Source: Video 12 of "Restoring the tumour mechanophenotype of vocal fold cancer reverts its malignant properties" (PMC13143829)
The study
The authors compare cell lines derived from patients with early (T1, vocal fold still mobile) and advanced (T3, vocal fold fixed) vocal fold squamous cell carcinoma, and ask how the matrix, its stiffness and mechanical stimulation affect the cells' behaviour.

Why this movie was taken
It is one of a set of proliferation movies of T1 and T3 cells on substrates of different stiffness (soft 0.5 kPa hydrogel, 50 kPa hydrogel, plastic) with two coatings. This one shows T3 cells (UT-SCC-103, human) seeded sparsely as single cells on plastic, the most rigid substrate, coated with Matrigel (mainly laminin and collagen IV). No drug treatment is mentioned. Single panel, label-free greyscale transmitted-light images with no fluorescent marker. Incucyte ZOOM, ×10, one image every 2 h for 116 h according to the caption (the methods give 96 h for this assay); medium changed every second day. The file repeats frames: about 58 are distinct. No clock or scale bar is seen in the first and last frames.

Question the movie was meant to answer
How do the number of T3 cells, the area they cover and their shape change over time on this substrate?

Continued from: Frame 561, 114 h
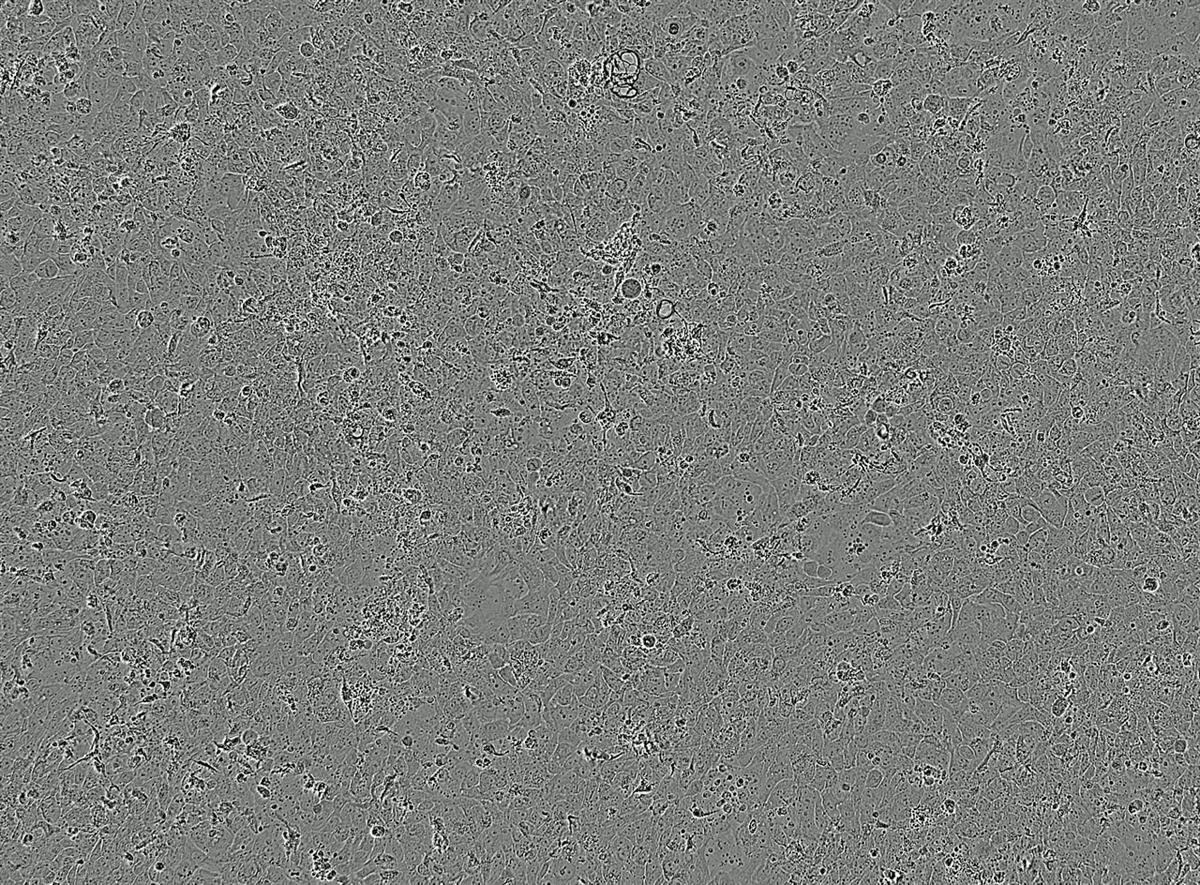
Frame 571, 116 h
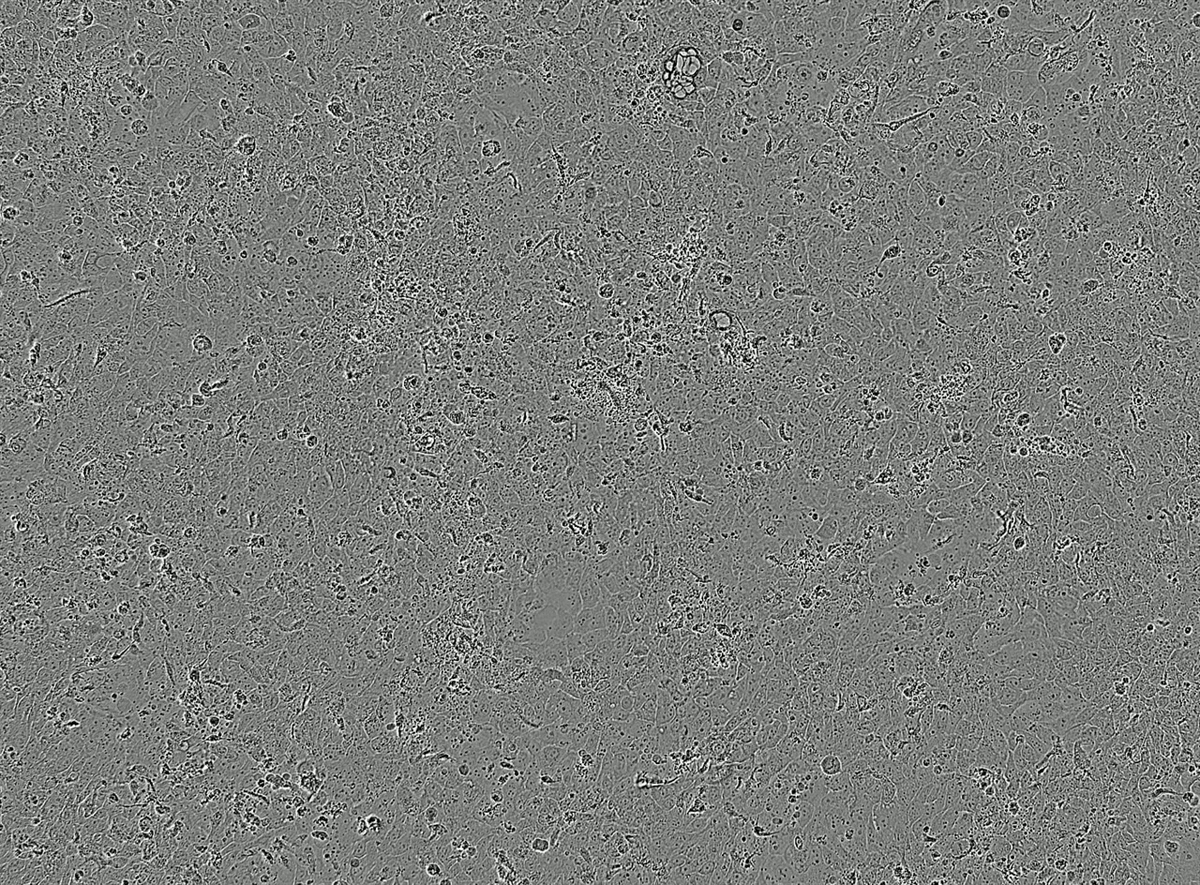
The closed carcinoma sheet keeps sliding toward the right edge, at very roughly 40 µm/h. Central masses, the small vacuole and the multi-vacuolated structure now advance almost equally, so the latter's lag has eased again. The left side still drifts down while the right runs nearly level, so the sheet continues to shear as it travels. Sliding of the whole layer over the plastic remains possible.

The multi-vacuolated structure again shows many distinct, rounded compartments, so the simplification at 114 h was probably a change in depth or orientation rather than lasting fusion or collapse. The large smooth sphere is no longer identifiable beside the small vacuole; it may have drifted off, lysed or respread. The granular cell below has lost its long upper process but keeps a short one, as expected if an adhesion released.

The flat patch rides along intact. Overall, sparse spindles and polygons have become a nearly closed, packed layer that stays mobile, with persistent debris suggesting ongoing death; late net growth remains unreadable.

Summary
T3 carcinoma cells build cover by dividing and by moving collectively. They probably pull through integrins on the laminin and collagen IV coating while fluid, reversible junctions hold neighbours together. At 0 h they are sparse spindles, polygons and round cells. By 16 h they have gathered into chains and islands, mostly by moving, and around 33 h these still stretch and split, although one group probably stays together as its shape changes. By 49 h cell number has clearly risen, and a band of cells migrates as a group past a stationary flat cell. Fronts merge into a large sheet by about 62–65 h. At 71–76 h the sheet tears, then heals by 79 h; the last large opening is gone by 90 h. The packed layer does not settle: once nearly closed, from about 81–85 h, it flows across the plate in one direction at about 35–45 µm/h, with internal shear. Granular debris accumulates throughout, so death probably accompanies growth, with recurring round pairs consistent with mitosis.

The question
The movie answers this partly. Covered area is clear: under a fifth of the field at 0 h, a quarter at 16 h, a third at 33 h, half at 49 h, about two-thirds at 65 h and over 95% by 79 h. Because cells cluster and move through the field, cover is not a direct measure of division. Cell number clearly rises between 0 and 81 h, but debris, hidden borders and flow make it unreadable later (98–116 h). Shape shifts from isolated spindles, polygons and round cells, through stretched cells at island edges, to mostly packed polygons with some broad, flat cells. In the companion movie of T1 cells on the same surface, compact, smooth-edged colonies cover only about 30% by 65 h and still leave gaps at 116 h, so faster cover and looser cohesion may go with the T3 line. One field of each cannot establish this, and this movie alone cannot attribute it to stage, stiffness or Matrigel.

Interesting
The confluent layer keeps flowing. A large vacuole moved at very roughly 40 µm/h between 98 and 108 h, assuming a full ×10 field. Marks on the plastic stay in place along the flow, so the movement is real. At 94–98 h cells at the top slant down while those at the bottom run straight; later the whole field moves at a more even pace but still bends and stretches, unlike a rigid layer turning. This could be an unjammed carcinoma sheet, as flocking reported in vocal fold carcinoma cells suggests (PMC12866692), or a layer sliding on weakened anchorage. Traction imaging with integrin, myosin or connexin inhibition would separate these.

Large vacuoles last for hours. An early one swells inside a single broad cell between 16 and 33 h; one about 50 µm across keeps its size from 96 to 108 h, and a multi-compartment structure rides along to 116 h. The late ones could be intracellular vacuoles, engulfed-cell remnants or fluid-filled lumens between cells. Their persistence is clear, their identity unknown. Confocal imaging with membrane, lysosome and apical markers would tell.

Granular masses build up well before confluence, including at 65 h, so death may be intrinsic turnover rather than crowding alone. I am moderately sure that they include dead cells. Caspase and membrane-integrity dyes with nuclear tracking would measure birth and death separately.

